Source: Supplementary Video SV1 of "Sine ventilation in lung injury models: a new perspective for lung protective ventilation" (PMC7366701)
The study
The authors mechanically ventilate anaesthetised male Sprague Dawley rats with injured lungs (surfactant washout with Tween, or high tidal volume ventilation) and compare four airway pressure profiles for gas exchange, lung mechanics and histology.

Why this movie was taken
It is alveolar microscopy video imaging, used to follow relative alveolar area during the breathing cycle. Four circular views stand side by side, labelled VCV (volume controlled), PCV (pressure controlled), LIN (most likely the paper's FLEX: volume controlled inspiration with a linear pressure fall in expiration) and SINE (sinusoidal airway pressure). VCV and PCV have passive expiration with a near-instant, exponential pressure fall. The images are in colour; no stain or marker is mentioned. Species is presumably rat; whether the imaged lung was injured, and whether all panels show the same field, is not stated. No clock or scale bar is visible in the first and last frames.

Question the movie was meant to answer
How do the visible alveoli change over the breathing cycle under each ventilation mode, and do the modes differ?

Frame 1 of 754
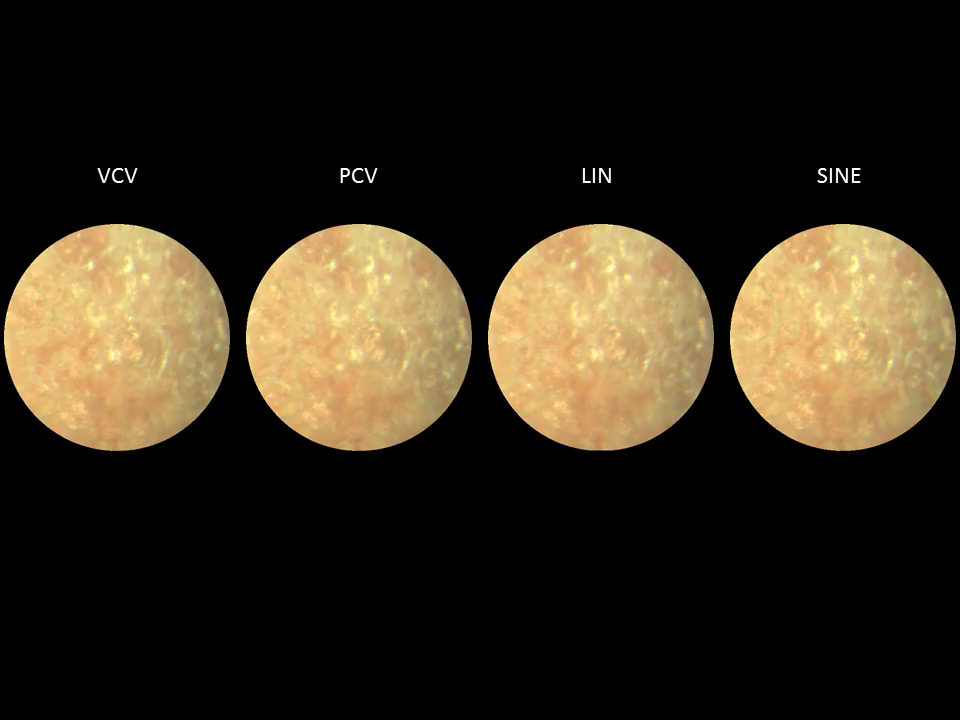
The lung surface here is a sheet of subpleural alveoli, air pockets separated by thin, capillary-filled septa and seen through the pleura. With no stain, contrast comes from light reflected at air-tissue interfaces and absorbed by blood. As airway pressure rises, air enters and the elastic septa stretch or unfold; as it falls, elastic fibres and surface tension pull the alveoli smaller. Type II cells secrete surfactant, which normally lowers that tension most when alveoli shrink and so keeps them open. In lungs that lose surfactant, alveoli tend to collapse in expiration and need higher pressure to reopen, and repeated reopening strains the epithelium. The four modes test whether the shape of the pressure change, especially a sudden versus a gradual fall, alters how the alveoli empty and refill.

At this moment the tissue holds at least some air: curved and ring-like outlines, probably alveolar walls, lie among bright reflections, with blood-rich patches between them. Many borders are indistinct, so I can't separate small or collapsed alveoli from blur. The same landmarks recur in all four views, suggesting one field starting from similar inflation. A single frame can't give the breathing phase, though, or show injury.

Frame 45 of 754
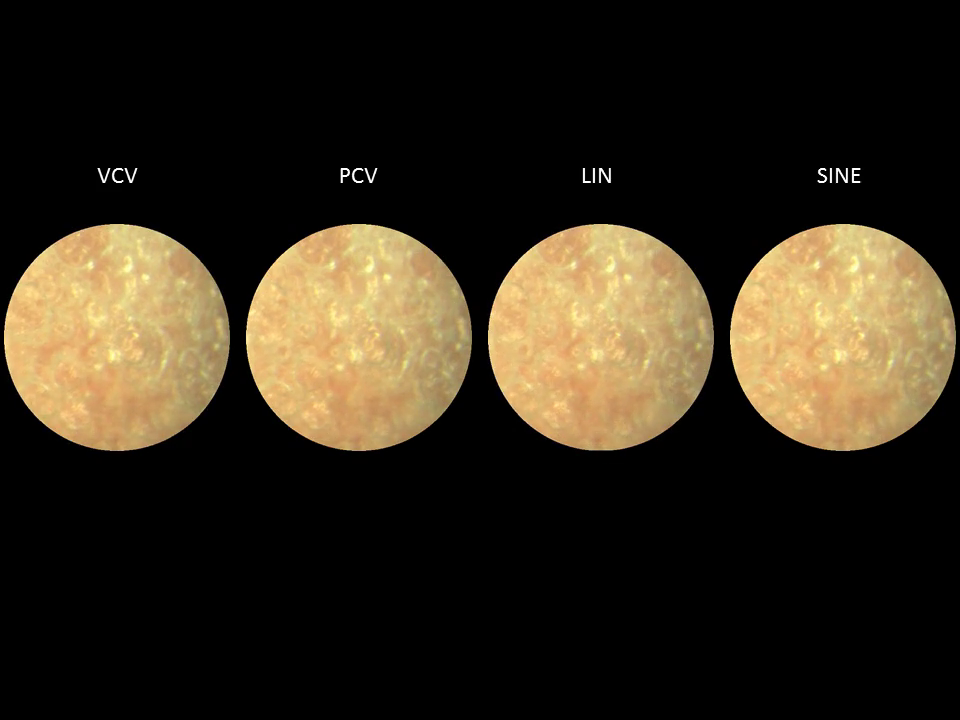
The lung goes through one breath, and the modes differ in both filling and emptying. SINE and PCV tissue expands abruptly, reaching at least nine tenths of its full spread by about frames 10 and 11. LIN and VCV tissue fills more gradually, to about frames 14 and 17. That fits a stepped pressure in PCV and a steady inflow in the two volume-controlled modes. By frame 30 VCV, PCV and SINE tissue is nearly back at rest, while LIN still holds about half its spread and settles around frame 44. LIN actually starts shrinking first, soon after its peak, as expected if a controlled fall in pressure lets elastic and surface forces shorten the septa little by little.

Landmarks across the field spread by about a tenth one way and 7% the other, so the tissue covers roughly 17-19% more area at its fullest in every mode. The apparent sliding belongs to the same expansion, whose centre lies outside the view. Outlines mostly sharpen too, so refocusing or magnification may contribute, and I can't call it recruitment. Return to the same pattern suggests a reversible cycle, with frame 1 near end-expiration.

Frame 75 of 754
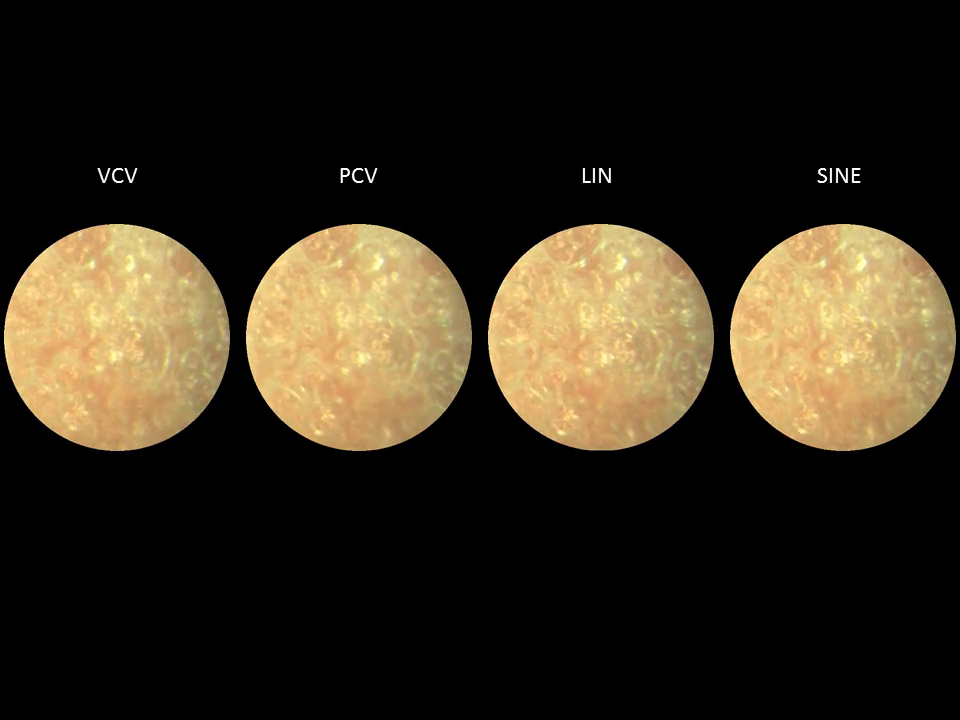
The lung rests near end-expiration until about frame 51, then fills a second time. VCV, LIN and SINE tissue moves first, while PCV tissue holds still until about frame 56 and then expands within roughly four frames, as a pressure step would make it do. VCV and LIN fill more slowly. All four are close to full at frame 65, but LIN peaks there and is already shrinking by frame 70. The small ring-like alveolus hardly changes size although the tissue between it and the central cluster lengthens, so septa seem to stretch mostly elsewhere.

By frame 75 VCV alveoli have recoiled most of the way, with about a sixth of their expansion left. SINE keeps a little over two fifths, PCV just over half and LIN about three fifths. The difference is already large: a sudden release lets stored elastic and surface energy empty the VCV airspaces within a few frames, and PCV follows slightly later. Loss of the extra area is smooth and every landmark survives it, so I see no clear recruitment or collapse.

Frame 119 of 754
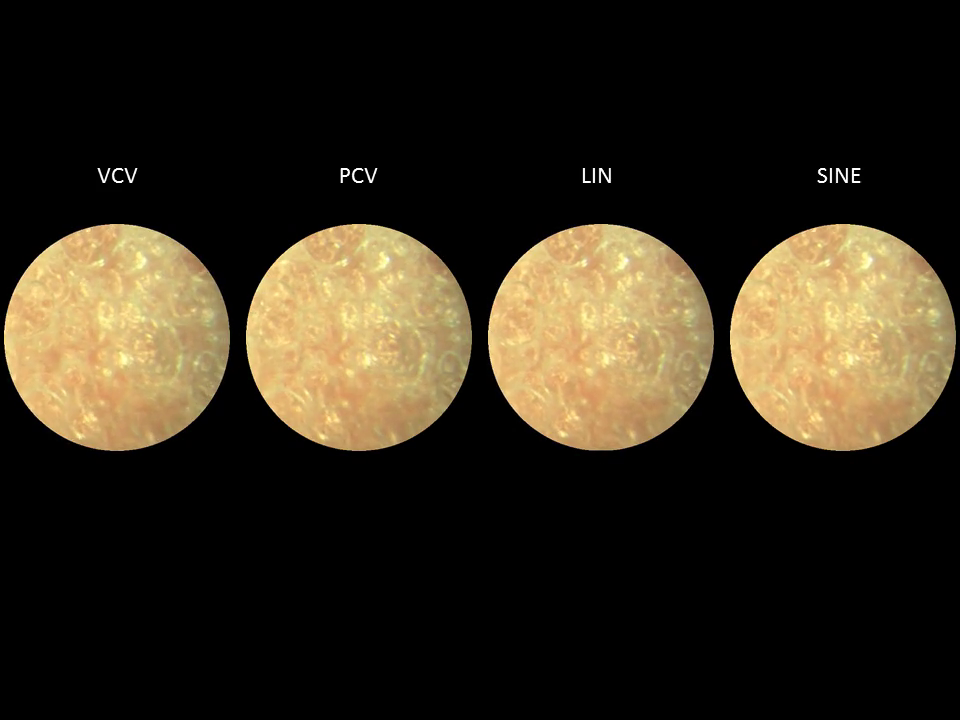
The lung finishes emptying and fills again. By frame 82 VCV, PCV and SINE alveoli are essentially at rest, while LIN alveoli keep over a third of their expansion and lose the last of it around frame 93. Filling from about frame 99 puts SINE clearly ahead at frame 104, with about four fifths of its expansion against roughly half in the others. All are near full at frame 112. At frame 119 PCV is still held open, as a constant inspiratory pressure would do, VCV and SINE have lost about a fifth and LIN a quarter.

This breath retraces the first almost perfectly, with the same positions, pauses and timing. A living lung, jostled by the heart and ventilated independently of the camera, would vary more. The movie therefore probably replays one recorded breath per mode, and the repeat adds no independent evidence about the slower LIN emptying.

In VCV, the small ring-like alveolus moves away from the central cluster, mostly by widening of the space inside the large curved wall, so septa there probably stretch, although movement toward the lens could contribute.

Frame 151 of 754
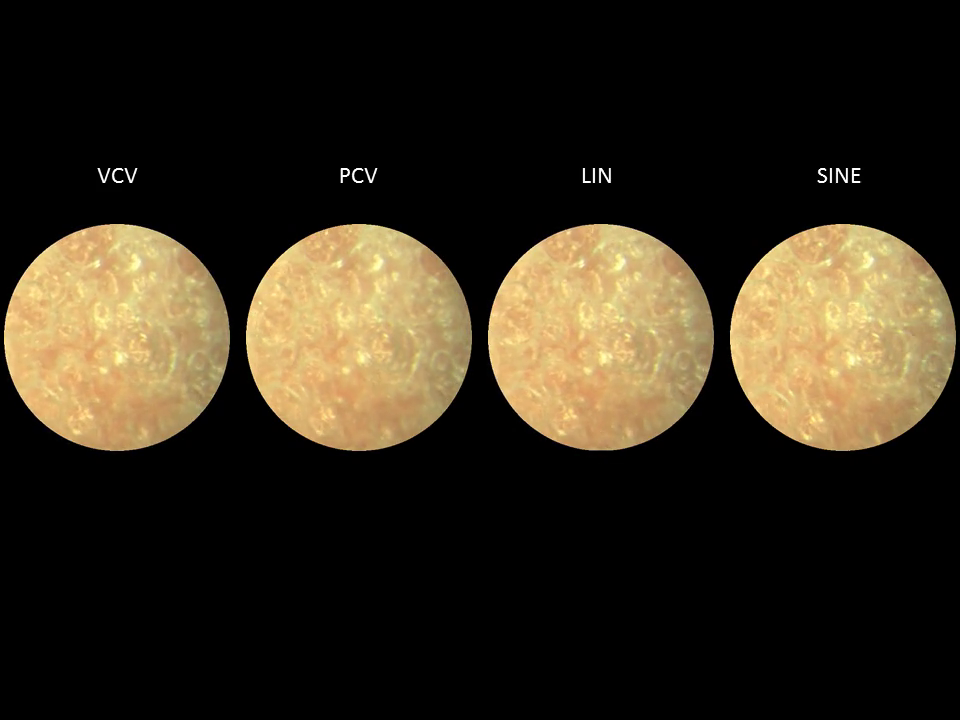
The lung empties and starts to refill. At frame 124 VCV and PCV alveoli keep only about a tenth to a sixth of their expansion, SINE about 30% and LIN over half. By frame 130 the first three are at rest, while LIN still holds roughly 30% and settles by about frame 140. SINE therefore gives up its expansion more gradually than PCV, between the passive modes and LIN. Slowly falling airway pressure opposing recoil would explain the LIN curve, but because the breath appears to be a replay of the same recording, its recurrence doesn't make the difference more certain.

At frame 151 all four views are refilling and SINE leads, as it did at the same stage of the previous breath, so its rapid filling is a feature of the recorded breath. In SINE, the large curved wall and small ring-like alveolus stay visible throughout end-expiration, so these airspaces probably do not close fully. They hardly separate from each other on inflation; the lengthening lies mainly between the central cluster and the wall.

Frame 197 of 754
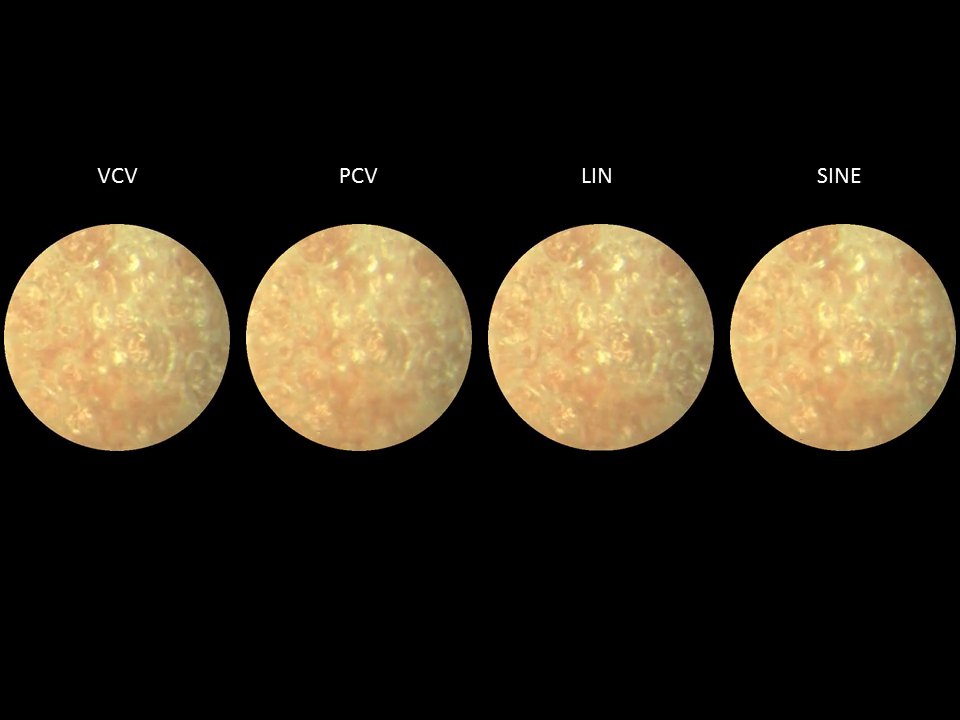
The lung completes another breath and starts the next. Filling brings all modes near full inflation by frame 159, but LIN alveoli have already lost about a quarter of their expansion by frame 166. By frame 174 VCV, PCV and SINE alveoli have recoiled to a tenth or less, whereas LIN alveoli still hold nearly half and settle around frame 187. LIN tissue thus starts emptying early and finishes late, which fits a pressure that falls steadily from the end of inspiration.

In SINE, the gap between the central cluster and the small ring-like alveolus widens by about 7% at peak inflation, most of it before the curved wall, then narrows again. Elastic septa there probably lengthen and recoil, though movement toward the lens would also widen the gap. Ring and wall persist at rest, which argues against these airspaces closing.

At frame 197 SINE lies behind VCV and LIN, and PCV is furthest behind. This is about one frame earlier in the breath than frame 151, when SINE led, so SINE probably starts slowly and then expands very quickly.

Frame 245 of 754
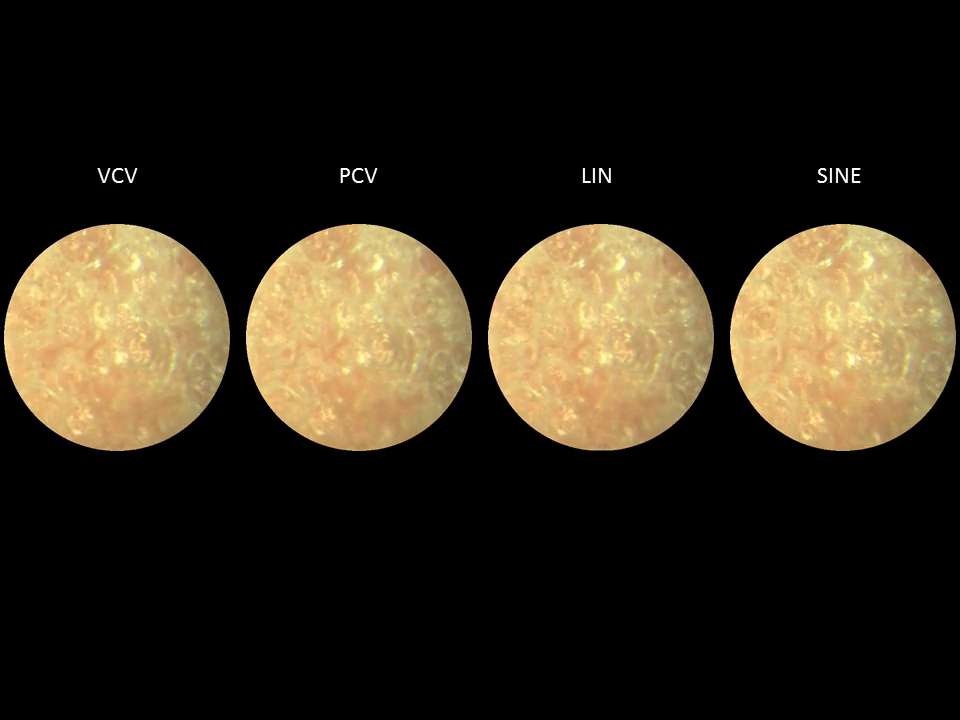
The lung completes another breath and starts the next. At frame 205 PCV, SINE and LIN alveoli are within a tenth of full expansion and VCV is still filling; at frame 213 PCV alone remains fully held, while LIN has already given up a quarter. By frame 221 elastic recoil has returned VCV, PCV and SINE tissue close to rest. LIN alveoli still keep nearly half their expansion then and a fifth at frame 229, and settle by about frame 234. This near-straight decline is what a linear pressure fall would produce if the tissue yields roughly in proportion to pressure.

In SINE, the gap from the central cluster to the ring-like alveolus widens and closes again, with both structures visible at rest. That is consistent with reversible septal stretch, or magnification, rather than airspaces closing and reopening.

At frame 245 SINE leads the refilling again. Its tissue goes from about a third to four fifths of full expansion within one frame, so an observation slightly earlier in the breath finds it behind and one slightly later finds it ahead.

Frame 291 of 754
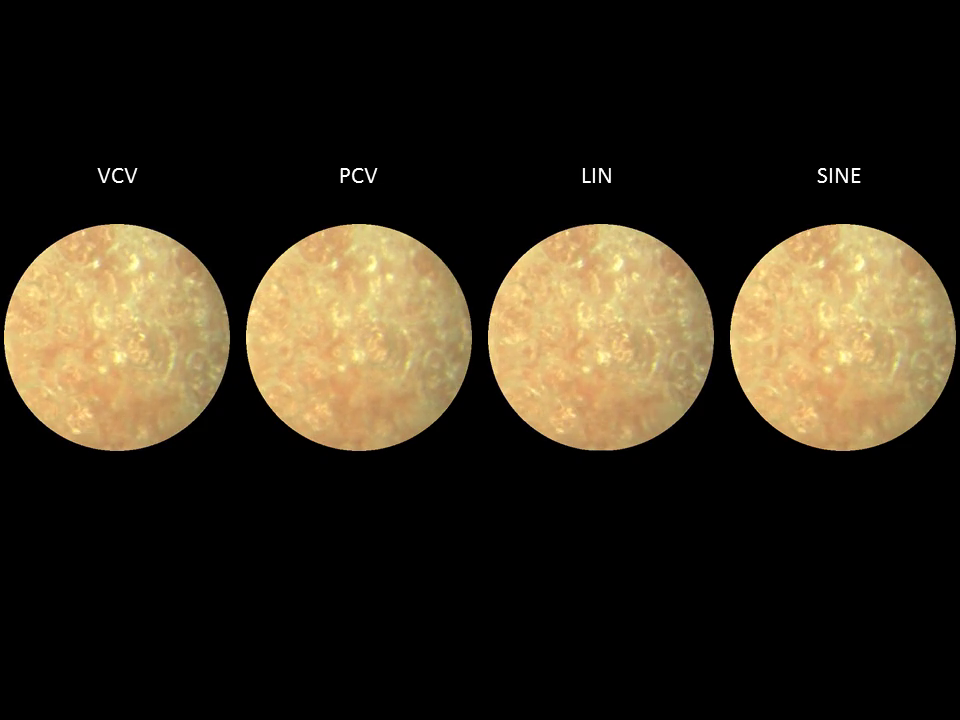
The lung completes another breath and begins the next. Filling peaks around frames 253 to 257. By frame 268 elastic and surface forces have brought VCV, PCV and SINE tissue to within a tenth of rest, while LIN tissue is only about halfway. LIN then keeps slipping back in fairly even steps through frame 276 and is at rest by frame 283. This steady slide, which begins as soon as LIN reaches its peak, suggests its recoil is paced by the controlled pressure fall, with no prolonged hold at full inflation.

In LIN, the gap between the central cluster and the ring-like alveolus widens by about 8% at peak inflation, then narrows. The ring barely changes size and stays visible at rest. Pure magnification should have enlarged the ring as well, so real, uneven septal stretch is likelier, although lens distortion near the edge of the view could mask its growth.

By frame 291 all modes are refilling. LIN and VCV lead with about two fifths of their expansion, SINE has about a third and PCV least, consistent with SINE's slow start and PCV's delayed step.

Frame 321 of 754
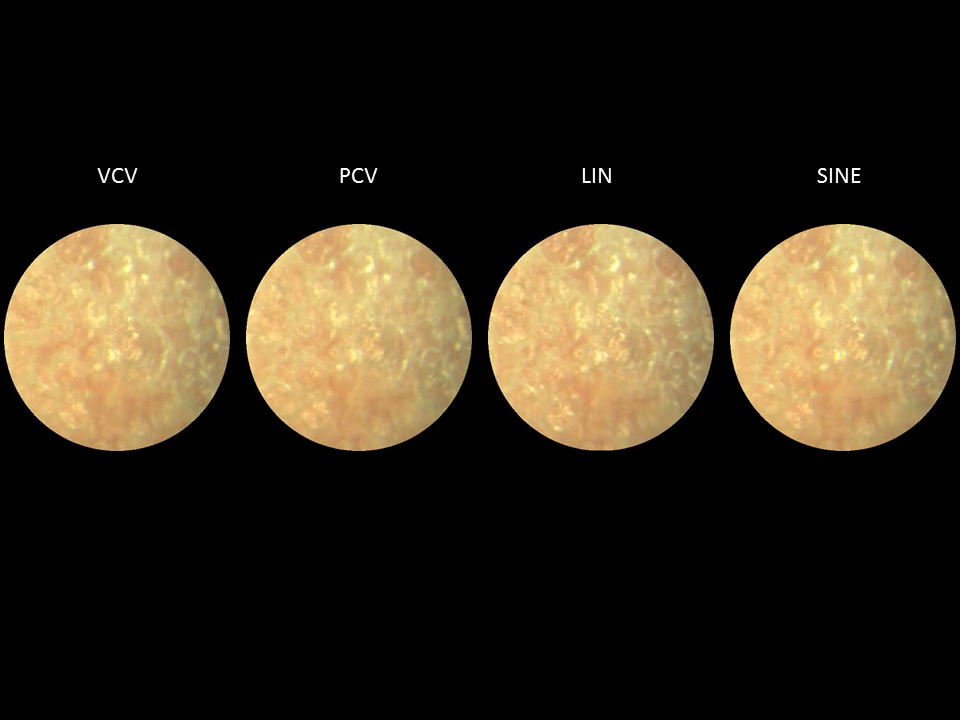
The lung finishes filling and then recoils, with VCV alveoli emptying fastest. All four modes are near full inflation at frame 301. By frame 306 LIN alveoli have already lost about a fifth of their expansion while VCV and PCV remain full, yet by frame 311 VCV tissue has clearly slipped back, to about a sixth, and the other three keep roughly two fifths to three fifths. PCV and SINE have largely followed by frame 316. LIN tissue still holds over a third then and about a quarter at frame 321. An early start and late finish fit a pressure fall that paces its recoil.

In VCV, the gap between the central cluster and the ring-like alveolus widens by roughly a tenth near full inflation, then closes. Above that ring, a cup-shaped outline emerges as the lung fills and fades by frame 311. An airspace there may expand and shrink each breath, but tissue moving through focus could produce the same change, so it isn't clear recruitment. The ring and curved wall remain visible throughout.

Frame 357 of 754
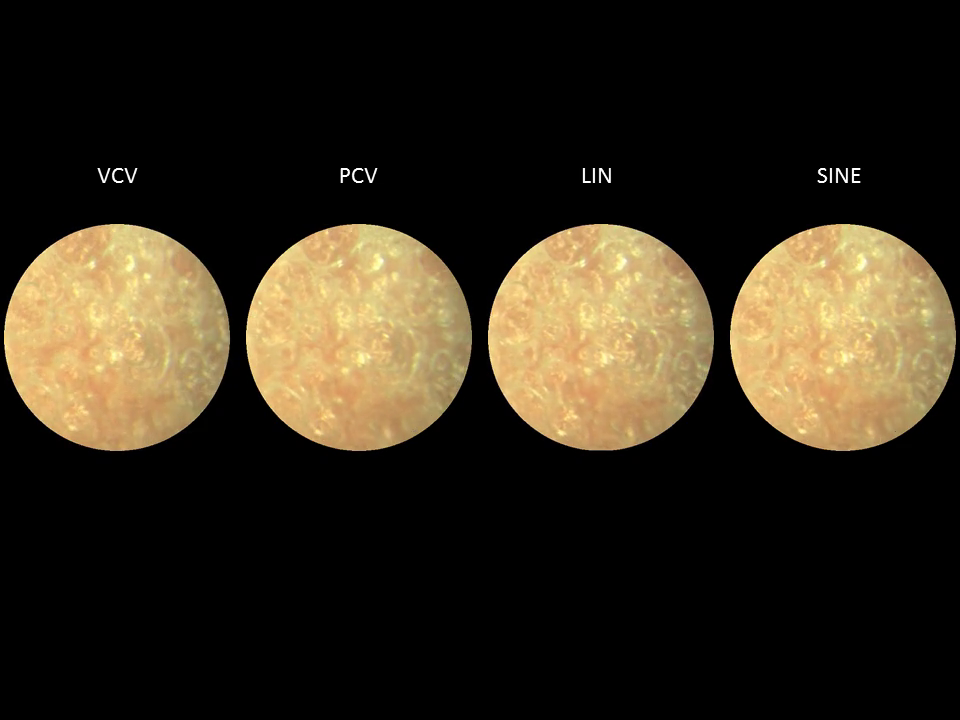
The lung finishes exhaling, rests near end-expiration at frames 328 to 333, and then takes another breath. LIN tissue, with about a quarter of its expansion left at frame 321, has almost joined the other modes by frame 327, so its delayed recoil still ends at about the same resting state. Filling is rapid: by frame 339 SINE has about four fifths of its expansion and clearly leads the other three, which have about half. All are well inflated by frames 345 to 351, with VCV filling last. By frame 357 recoil is well under way and VCV clearly leads, with only about a sixth of its expansion left, while SINE keeps over two fifths, PCV over half and LIN about three fifths.

In SINE, the gap between the central cluster and the ring-like alveolus widens by about 7%. Nearly all of that lies between the cluster and the large curved wall, so the airspace that wall bounds probably expands as its septa stretch or unfold. Magnification or tilt could contribute. Wall and ring both persist through the resting frames, again favouring expansion of open airspaces over closure and reopening.

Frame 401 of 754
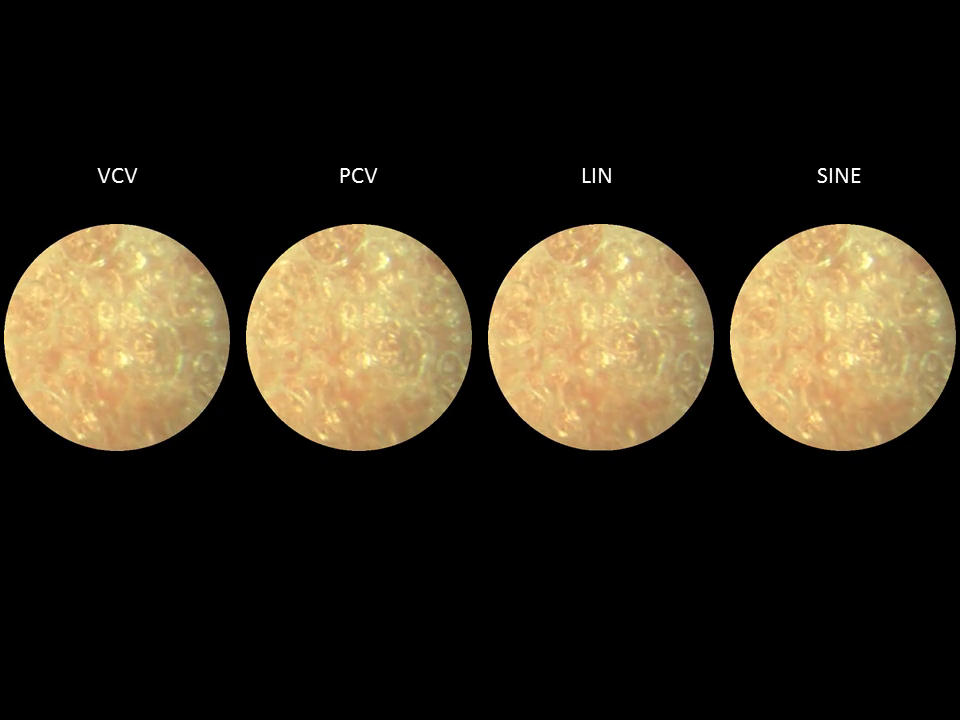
The lung completes its exhalation and fills again. By frame 364 elastic and surface forces have carried VCV, PCV and SINE tissue almost to rest. LIN tissue still holds over a third of its expansion and settles by about frame 375, as expected if airway pressure paces its recoil. Around frame 385 the modes fill in different ways: VCV and LIN alveoli have about two fifths of their expansion, SINE about a third and PCV least. By frame 387 SINE has nearly caught full inflation. A smooth sinusoidal pressure alone would be expected to spread that rise over a longer time, so tissue that yields abruptly above some pressure, or a steeper applied waveform, could be involved.

All four modes are near full at frame 394; by frame 401 PCV is still held open while LIN has lost a quarter. In SINE, a cup-shaped outline emerges above the ring-like alveolus, resembling the one in VCV. The same airspace may expand in both modes, but movement into focus could produce it too. The large curved wall and ring persist throughout rest, and the cluster-to-ring gap widens only by several percent on filling.

